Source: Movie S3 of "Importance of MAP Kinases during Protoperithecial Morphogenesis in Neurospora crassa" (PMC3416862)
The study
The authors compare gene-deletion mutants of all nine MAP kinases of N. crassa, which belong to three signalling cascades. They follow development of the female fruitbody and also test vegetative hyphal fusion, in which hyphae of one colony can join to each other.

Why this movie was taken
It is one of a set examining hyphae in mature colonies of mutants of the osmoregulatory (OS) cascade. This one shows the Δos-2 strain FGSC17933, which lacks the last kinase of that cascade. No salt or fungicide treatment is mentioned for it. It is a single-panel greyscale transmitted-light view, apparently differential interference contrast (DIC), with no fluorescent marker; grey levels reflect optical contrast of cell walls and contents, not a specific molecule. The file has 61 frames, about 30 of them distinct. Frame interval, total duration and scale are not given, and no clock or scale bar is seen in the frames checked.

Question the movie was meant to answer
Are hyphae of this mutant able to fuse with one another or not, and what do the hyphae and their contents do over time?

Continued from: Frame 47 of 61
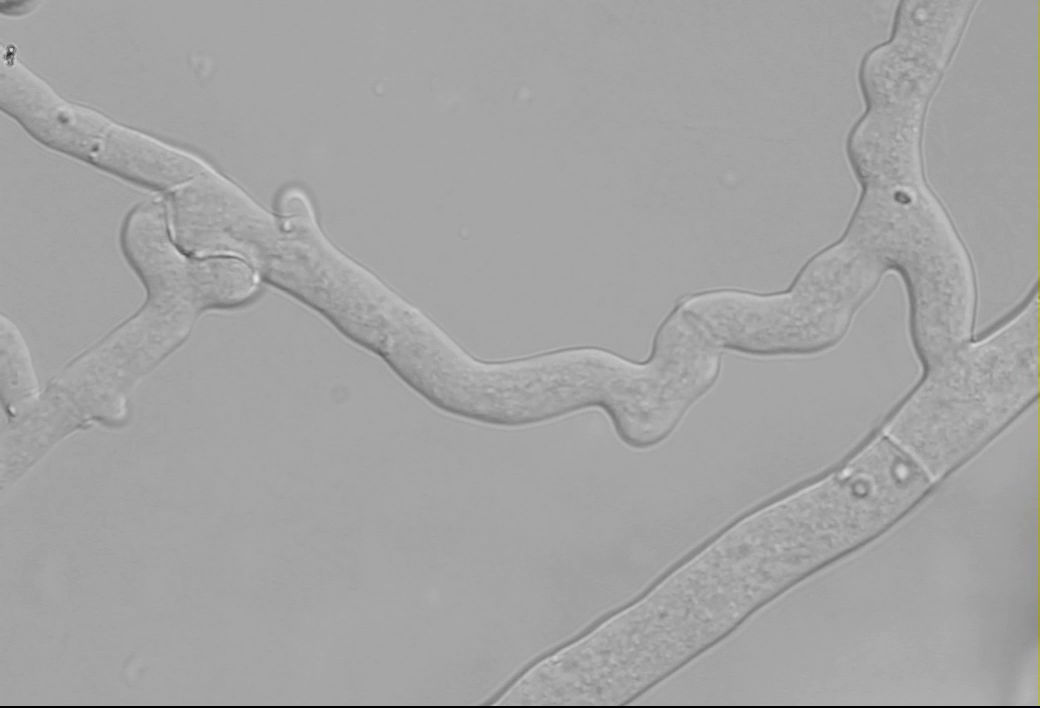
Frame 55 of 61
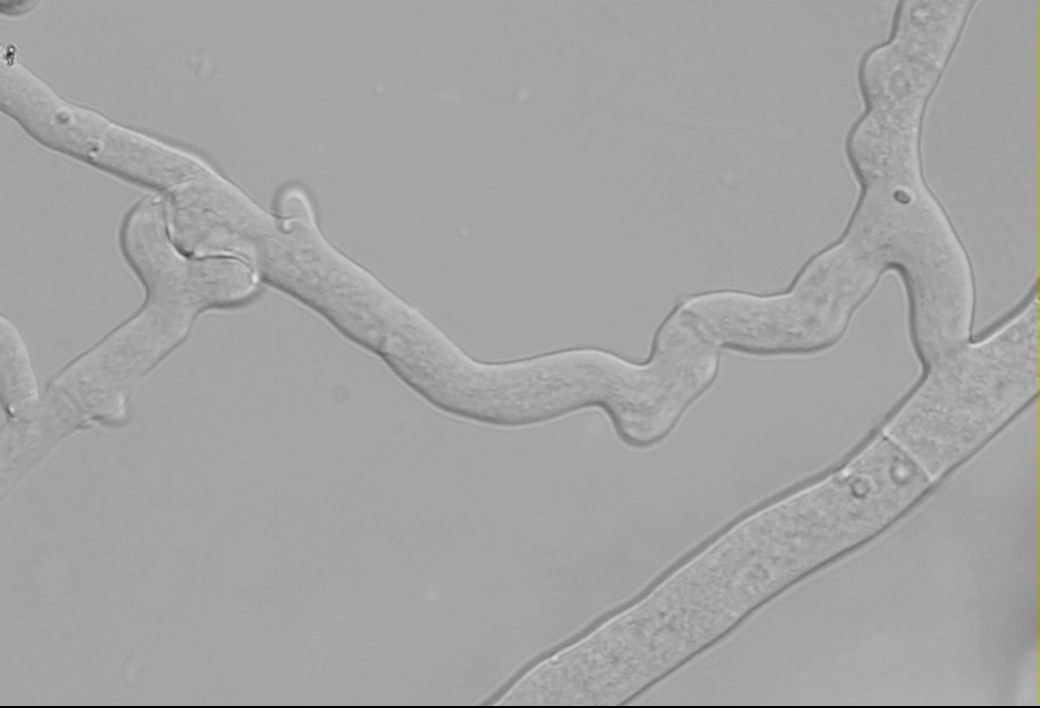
The connected hyphae still rearrange their cytoplasm, but their contents become patchier at the end of this interval. The fork, its stalk, the arm and the junction turn smoother, while the neighbour just past the contact and parts of the winding hypha stay coarsely granular. The fork also cleared before the second pulse, so another vacuole-rich stretch could be on its way, but no large vacuole has appeared there. A slight focus shift may add to the smoothing, although granules nearby remain distinct.

The near part of the knobbly branch now shows several faint round outlines, probably small vacuoles, on the junction side of its cross-wall. They could be moving toward the junction or simply coming into focus. The branch stays granular while the junction beside it turns smooth, so its contents are not visibly spilling into the junction at this moment.

The bodies at the junction and behind the broad hypha's septum keep their places, and the cross-lines at the bend remain visible. The fork's wall line and the peg are also unchanged, so evidence for an open contact still rests on the two earlier pulses.

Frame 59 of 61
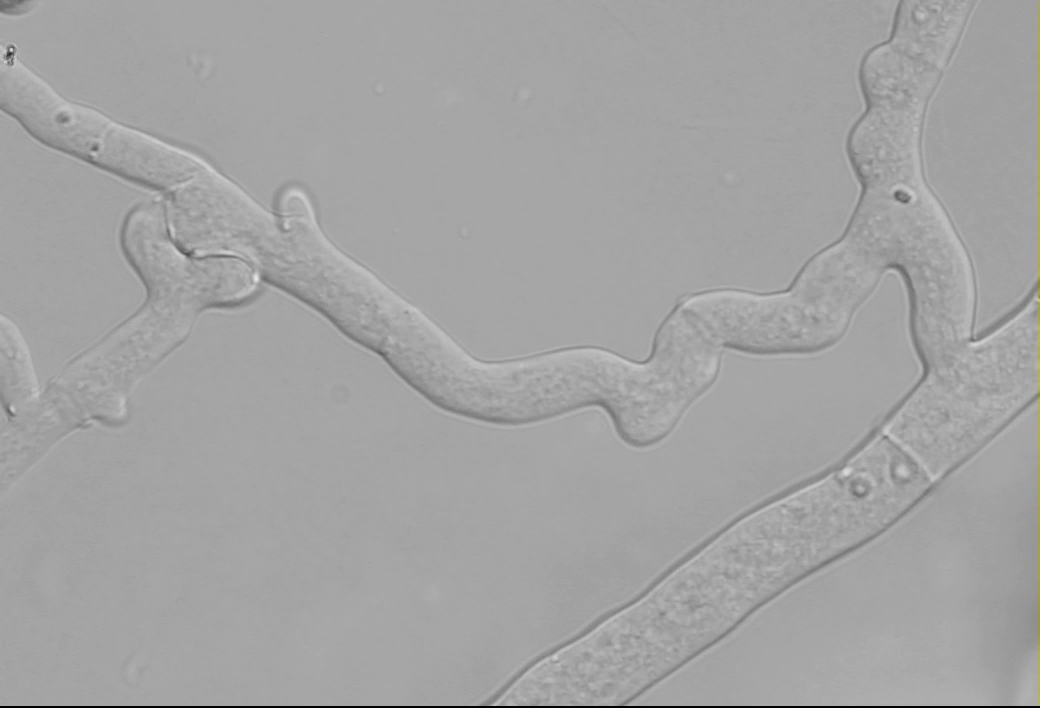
The connected hyphae refill their smooth stretches with granular cytoplasm, and no third vacuole train appears. The clearing I flagged in the fork was therefore not followed by a pulse this time: its stalk regains granules with no large vacuole in the fork or just past the contact.

The arm, nearly smooth before, first gains faint granules and then distinct small round bodies, probably small vacuoles or other organelles. Similar granules lie in the near part of the knobbly branch, while the end of the winding hypha nearest the arm is smoother. The branch could therefore have supplied the arm, but it was just as granular before, so its contents give no sign of a new outflow. Coarse granules farther back in the winding hypha are the other candidate, and none can be tracked.

The fork's wall line, the peg, the cross-lines at the bend and the anchored bodies are unchanged. Cytoplasm clearly keeps moving without OS-2. Fusion at the fork remains likely from the two earlier pulses, but no pore or crossing has been seen.

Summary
A mature *Neurospora* colony works as a shared network: turgid hyphae joined by branches, fusions and septal pores let pressure differences move cytoplasm and organelles in bulk. In this Δ*os-2* colony, a forked hypha already pressed two lobes against its neighbour at frame 1. By frame 5 large vacuoles, followed by granular cytoplasm, had appeared in the winding hypha beyond that contact. They passed a pair of fixed cross-lines at a bend, reached the connecting arm by frame 7 and the broad hypha by frame 9, moving away from its septum. One round body, probably a small vacuole, caught against those cross-lines and faded between about frames 21 and 45. A second vacuole-rich pulse followed the same order by frames 15–21, so directed flow repeated along one open route. From about frame 29 to frame 59 the cytoplasm kept rearranging without another large train, and its direction could not be read. The fork and junction cleared near frame 55 and refilled by frame 59. Throughout, the hyphae kept their width, the lobes and peg did not visibly grow, and bodies near the septum and junction held their places.

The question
Largely yes, by inference. The movie clearly shows that hyphae lacking OS-2 move their contents: frames 5–9 and 15–21 carry vacuoles and granules through the winding hypha and arm to the broad hypha. Fusion at the fork is likely. In both pulses the fork lost its vacuoles or smooth contents as vacuoles appeared beyond the contact, while the neighbour's compartment across the nearby septum changed less. The authors' caption likewise reads the streaming as flow through fusion connections, and an independent screen does not list *os-2* among genes required for fusion (PMC4204872). In a companion movie of another Δ*os-2* strain, FGSC11436, hyphal tips instead grow past the hyphae they meet; strains lacking the same kinase differ, so another genetic difference probably explains that defect. Limits remain: no pore opened or organelle crossed on screen, the wall line persisted to frame 59, and the open arm could be a branch. No new contact forms, and without wild type, fusion frequency cannot be judged.

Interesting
First, large vacuoles travelled in two trains separated by granular cytoplasm, then stopped appearing. Pressure changes upstream may release them in batches, or the supply may simply have varied. The trains are clear, the cause a guess. Vacuole-membrane GFP, longer recording and wild-type controls would test it.

Second, both trains passed the fixed cross-lines at the bend, yet one round body stuck there. The lines may be a septum with an open pore or the rim of an older fusion, which would make the bend a second fusion site. A cell-wall dye with optical sections would show the opening.

Third, the main stream turned away from the broad hypha's septum, while bodies behind it and at the junction stayed put. The pore may be plugged, or pressure may favour the other direction; I am moderately sure of the flow path but not the cause. The bodies may be tethered vacuoles or Woronin bodies, which *Neurospora* holds at the cell cortex rather than at the septal pore, a pattern proposed to keep pores clear for streaming (PMC2690989, PMC2694278). Tagged HEX-1 would identify Woronin bodies and show plugging, and photoactivated cytoplasmic GFP would measure exchange.

